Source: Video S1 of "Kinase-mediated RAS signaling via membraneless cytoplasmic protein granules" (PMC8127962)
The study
The authors work on EML4-ALK, a cancer-causing fusion of part of the protein EML4 to the intracellular kinase part of the receptor tyrosine kinase ALK, without ALK's transmembrane domain. They ask where in the cell this protein sits, what the physical nature of those sites is, and how it signals to RAS and MAPK.

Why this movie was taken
It is one of several tests of the physical properties of the spots (puncta) that the fusion protein makes in the cytoplasm. It is live-cell confocal microscopy of Beas2B cells (non-transformed human bronchial epithelial line) expressing EML4-ALK variant 1 tagged with the fluorescent protein mTagBFP2; no drug treatment is mentioned. Single panel, one channel in greyscale: bright signal is tagged EML4-ALK. A white arrow drawn on the image marks an area of interest. 76 frames of 282 by 282 pixels; frame interval, total duration and scale are not given, and no clock or scale bar is visible in the frames shown.

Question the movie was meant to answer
How do the EML4-ALK spots behave over time, and what happens, if anything, when spots come near each other?

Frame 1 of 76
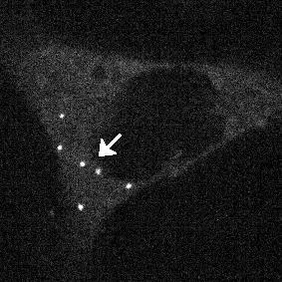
The EML4-ALK in this bronchial epithelial cell is split between two pools: a dim one spread through the cytoplasm and a concentrated one in about six compact puncta. The nucleus is the large dark oval, largely free of tagged protein. The puncta cluster in the cytoplasm on one side of it, and two of them, at its edge by the arrow, lie close together but are clearly separate. One of this pair is dimmer and more diffuse, perhaps because it sits slightly out of focus.

Normal ALK is a membrane receptor that ligand brings together so that its kinase domains phosphorylate each other. From other work, the fusion replaces that control with EML4's trimerising coiled coil, which crowds kinase domains together without ligand; phosphorylated ALK then recruits adaptors such as GRB2, leading to RAS activation. This channel reports where the protein is, not whether it is signalling.

The puncta could be protein cargo on vesicles, solid aggregates, or membraneless assemblies held by many weak contacts. Encounters should help separate these: liquid-like bodies could coalesce and round up, whereas solids would tend to stick while keeping their outlines. Vesicles can also fuse, so merging alone would not exclude membranes. A single frame cannot yet distinguish them.

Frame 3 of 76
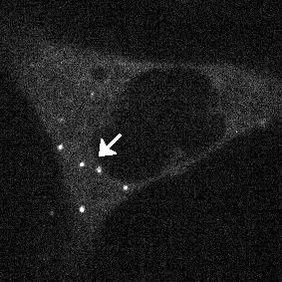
The puncta are moving independently within the cytoplasm, by small local shifts rather than long directed runs. One beside the lower edge of the nucleus moves slightly along it toward the cluster, while its neighbours barely move. Such jostling is what a crowded, cytoskeleton-filled cytoplasm would give a body this large, and it lets puncta meet by chance. It doesn't tell us whether they have membranes.

The pair by the arrow has not come closer and stays separate. Its dimmer member, against the nucleus, changes outline from frame to frame; it could be a soft body, two unresolved ones, or simply noise.

The uppermost punctum almost vanishes, then returns faintly at nearly the same place, and another faint one appears deeper in the cytoplasm. Drifting through the thin confocal section explains both more simply than dissolving and assembling, and bleaching is unlikely because the other puncta stay bright. A change in the number visible therefore can't by itself be read as fusion or disassembly.

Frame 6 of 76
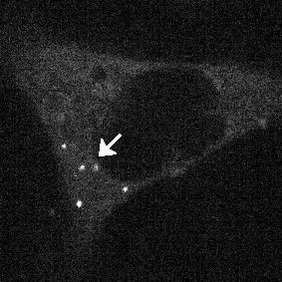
The two EML4-ALK puncta by the arrow are now drawing together, with the gap between their centres about a fifth smaller. Most of the approach comes in one step midway, as the dimmer one shifts away from the nuclear edge toward its partner. They remain separate, so this is an approach, not yet an encounter. Chance jostling could explain it; a tether or motor pulling them together can't be excluded.

The lowest punctum creeps steadily toward the nuclear level, while the one near the cell margin moves inward. The dark cytoplasmic vacuole stays put, so the whole field isn't drifting. The lowest one's consistent direction hints at slow cytoplasmic flow or weak cytoskeletal transport, but the path is short.

The dimmer partner fades and broadens, probably by leaving focus. The brighter one also briefly breaks up and then recovers, which weakens the idea that a ragged outline reveals a soft body: motion during scanning or noise could produce both. The faint upper puncta are also lost from view, with no sign of merging.

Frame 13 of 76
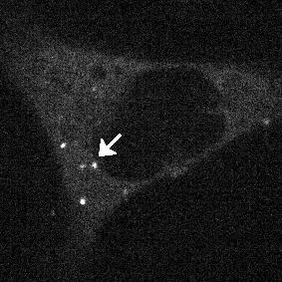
The two EML4-ALK puncta by the arrow come closer without merging. They first separate slightly, then close to a little less than their starting gap and hold there. This back-and-forth fits constrained jostling better than a steady pull, though a loose tether remains possible.

They also trade brightness: the one at the nuclear edge sharpens into a compact, bright spot while its partner fades. Protein could be passing from one to the other through the dilute cytoplasmic pool, but the partner briefly recovers while its neighbour stays bright, so movement through the focal plane is the simpler reading. The sharpening also supports defocus, rather than softness, as the cause of the nuclear-edge punctum's earlier diffuse look.

The lowest punctum continues toward the nuclear level, strengthening the case for slow flow or weak transport. The punctum beneath the nucleus dims late with no neighbour near enough to have absorbed it, so leaving focus is more likely than fusion; dissolving can't be excluded.

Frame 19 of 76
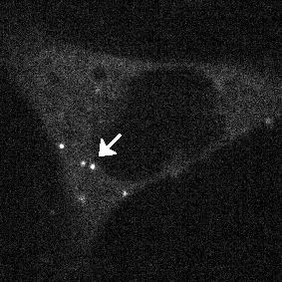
The two EML4-ALK puncta by the arrow close in on each other but remain separate bodies. From just after the last note, their gap shrinks over several frames by about a quarter, then opens slightly, ending about a fifth narrower overall. Both contribute: the nuclear-edge punctum first moves away from the nucleus, then its partner shifts toward it, and the line joining the pair tilts as the partner also slides sideways. That sustained closing, with neither doing all the moving, makes a loose tether or shared local flow somewhat more plausible, although constrained jostling still suffices. With no contact yet, their material state remains untested.

The partner regains a compact, bright form while its neighbour stays bright, which weakens the idea that one was feeding the other. The punctum beneath the nucleus also returns in place, so it had probably left focus rather than dissolved. The lowest one dims over several frames, then fades sharply, with no neighbour near enough to have fused with it; loss of focus is again likeliest.

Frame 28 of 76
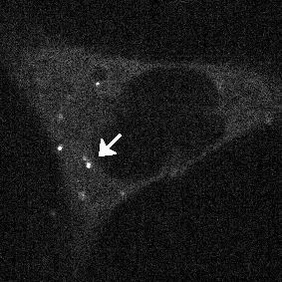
The two EML4-ALK puncta by the arrow now meet, but they don't visibly complete a merger. They close until their signals run together into one bright, elongated body for a few frames. A dimmer lobe then reappears beside a compact bright one, and by the end a narrow gap is starting to show. The line joining them has swung much steeper, as if they had rolled around each other while close.

Freely coalescing liquid would be expected to round into one body and stay that way, so this is the first evidence against ready fusion. It fits solid or gel-like granules, or vesicles that touch without fusing. They may also have overlapped at different depths without contact, and very slow fusion remains possible. Because brightness switches between them on approach, I can't say which punctum is which afterwards.

The punctum below the vacuole sharpens while the one beneath the nucleus dims, again probably focal drift.

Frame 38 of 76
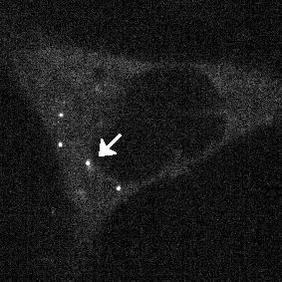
The two EML4-ALK puncta by the arrow meet again and stay together longer, but still show no lasting fusion. They touch as two bright lobes, shorten into an elongated body, then look like one compact, nearly round spot. That is the sequence coalescing droplets would give, yet a second lobe soon reappears on the side toward the nucleus's lower edge and fades to a haze beside a single sharp punctum.

Because the round stage didn't last, the likelier reading is two bodies in contact, or stacked in depth, that keep their identities while turning around each other. The final punctum looks no larger than its unpaired neighbours, which also argues against combined contents, although the second body may simply be out of focus. Their prolonged closeness suggests sticking or shared confinement. Solid or gel-like granules fit; non-fusing vesicles and incomplete, slow fusion remain possible.

Elsewhere, the puncta beneath the nucleus and near the upper cell margin sharpen while the one below the vacuole fades, probably from changes in depth.

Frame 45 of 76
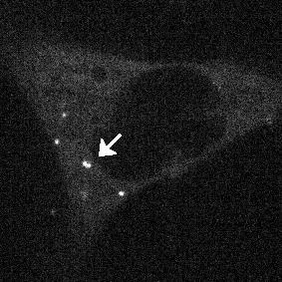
The two EML4-ALK puncta by the arrow pass through another apparently single stage and come out as two bodies, which strengthens the case that they touch without fusing. The haze beside the sharp punctum gives way to one nearly round spot, a little larger than its neighbours, for a few frames. A weak lobe then shows on the opposite side from the earlier haze, and the spot widens and resolves into two bright lobes of similar size, still touching. The line joining them ends about 40 degrees flatter than it began. The pair may have turned right around, with one body passing above or below the other in depth, or only pivoted while the two swapped focus; because they were not resolved in between, I can't tell which.

A fused droplet would have little reason to split back into two similar halves. Remaining together through repeated encounters suggests adhesion or a shared confined space. That fits solid or gel-like protein granules, but docked vesicles would look the same, and very slow fusion isn't excluded.

The unpaired puncta make only small, differently directed shifts, so the pair's rearrangement isn't simply whole-cell drift.

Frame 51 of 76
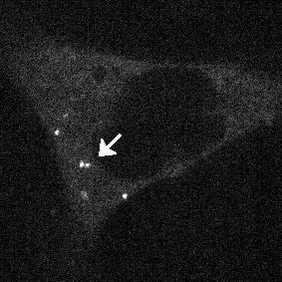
The two EML4-ALK puncta by the arrow stay distinct throughout and come slightly apart. They go from touching to narrowly spaced, almost touch again, then end with a thin dark gap. The line joining them tilts more steeply, then swings nearly flat. Both remain compact and mostly sharp, so they now lie side by side at similar depth, with no lasting bridge or sign of rounding into one. This strengthens the case against ready liquid-like fusion. A gap that opens and closes suggests weak sticking or shared confinement rather than a rigid bond, although the spacing changes are near the limit of resolution. Non-fusing vesicles still fit too.

The punctum at the neighbouring cell margin blurs, then returns bright farther along the margin, away from the pair, probably having moved in depth as well. The faint one above it briefly looks double; noise or two unresolved bodies explain this as well as splitting would.

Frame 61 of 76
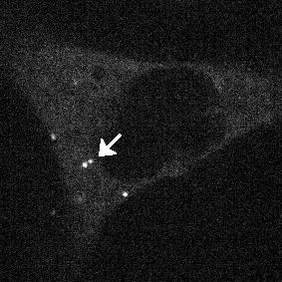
The two EML4-ALK puncta by the arrow go through another close encounter and again come out as two. They first part slightly, then the one nearer the nucleus dims to a hazy lobe pressed against its bright partner. The lobe swings from the lower to the upper side of that partner and finally sharpens into a compact spot, with a barely resolved gap.

This time the dim body can be followed for most of the encounter, and its partner shows no obvious growth as it fades. That favours a body tilting out of focus while pivoting around its neighbour over one emptying into it. The punctum beneath the nucleus stays bright, so bleaching doesn't explain the fading. Repeated contact without coalescence further supports solid or gel-like granules that stick weakly or share a confined space; non-fusing vesicles remain possible.

The punctum at the cell margin slides a short way along it toward the pair's level, then dims, probably by leaving focus.

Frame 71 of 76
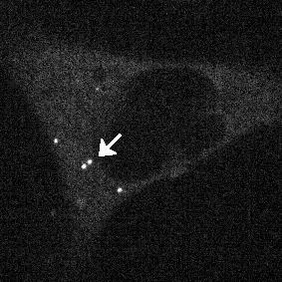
The two EML4-ALK puncta by the arrow make their clearest contact-and-release cycle yet. They part, close again, run together into an elongated body, then look like one compact spot larger than the unpaired puncta, and soon afterwards separate into two equally bright bodies with a narrow gap.

Both were sharp going in and coming out, so here the single stage is better explained by close overlap than by one body leaving focus. The line joining them ends near its original tilt, though a swap of places can't be excluded. Coalesced liquid would be unlikely to divide so evenly and so soon. This strengthens the case for solid or gel-like granules that touch reversibly; vesicles that touch without fusing still fit.

The punctum at the cell margin sharpens and moves inward, while the one beneath the nucleus creeps toward the pair. These opposing paths argue against whole-field drift. Faint specks in the upper cytoplasm appear at changing positions, one as a streak, possibly small, faster-moving assemblies, though noise is possible.

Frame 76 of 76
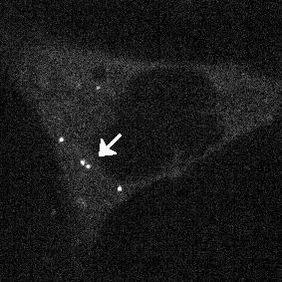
The two EML4-ALK puncta by the arrow pivot around each other while in contact and finish the movie as two bodies. After parting slightly they close until their edges touch, and the line joining them swings through about 75 degrees, from sloping one way to the opposite slope. A narrow gap then begins to reopen. Both stay sharp and resolvable throughout, so this turn, unlike earlier ones, can be followed directly and doesn't depend on focus.

Bodies that keep their outlines while rolling in contact are probably solid or gel-like, held by weak sticking or shared confinement. Across the movie, repeated encounters never produced a lasting merger, which argues against ready liquid coalescence. It doesn't show that the puncta lack membranes: non-fusing vesicles would behave alike, and slow fusion could outlast the recording. Membrane markers and photobleaching recovery would test these alternatives.

The punctum at the cell margin keeps moving inward, while the one beneath the nucleus barely moves, so the turn isn't whole-field motion.

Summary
EML4-ALK in this bronchial epithelial cell exists as a dim cytoplasmic pool and a few compact puncta, mostly on one side of a nucleus that largely lacks it. From other work, EML4's trimerising coiled coil crowds the kinase domains together without ligand, allowing phosphorylation, adaptor recruitment and RAS activation. This movie shows where the protein is, not its signalling.

Times are frame numbers, because no interval is given. The arrowed pair began clearly separate (frame 1) and approached unevenly (frames 3–19). Their signals first ran together at about frames 22–25 and had begun to part by frame 28. Further close encounters followed through frame 76. Single-looking stages at about frames 32–33, 39–43 and 69 did not last, and two bodies were evident at frames 51, 71 and 76. In the last frames they swung about 75 degrees around each other, touching partway through. Other puncta made small, differently directed shifts. Several faded and returned, probably by crossing the focal plane, and none visibly fused.

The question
The puncta persist, jostle locally and, when they meet, touch or overlap, pivot and separate without lasting fusion. The movie answers the behavioural question fairly clearly for one pair, and the question of physical nature only partly. Contact and separation appear around frames 22–28, 30–53, 54–64 and 66–76. The strongest evidence is the separation at frames 70–71 and the resolved turn over frames 72–76.

This argues against ready liquid-like coalescence and fits solid or gel-like granules. Non-fusing vesicles fit too, so the movie cannot show that membranes are absent. Overlap in depth could mimic contact, and fusion slower than the recording would be missed. Other work is divided: one study found variant 1 foci static, resistant to hexanediol and only partly recovering after bleaching (PMC8647013), while another saw variant 1 condensates fuse in HeLa cells, though with little protein exchange (PMC8113584).

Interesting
1. The pair stays close after meeting, from about frame 22 to the end, never parting to much more than half its starting distance. Weak adhesion or a shared cytoskeletal pocket could hold it. I'm fairly confident of the pairing, but not of its cause. Fast volumetric tracking of many pairs, with and without cytoskeletal depolymerisation, would help separate these explanations.

2. Several puncta wander yet stay in or return to small territories; for example, the one below the vacuole is near the same place at frames 13 and 76. Caging or anchoring could explain this. My confidence is moderate, because fading interrupts the tracks. Three-dimensional tracking beside inert particles of similar size would test for more than ordinary crowding.

3. Most bright puncta lie on one side of the nucleus, although the dilute pool extends around it. Local assembly, retention or transport could produce this. My confidence is low, from one cell and one optical section. Whole-cell stacks of many cells with centrosome, microtubule and organelle markers would test it.

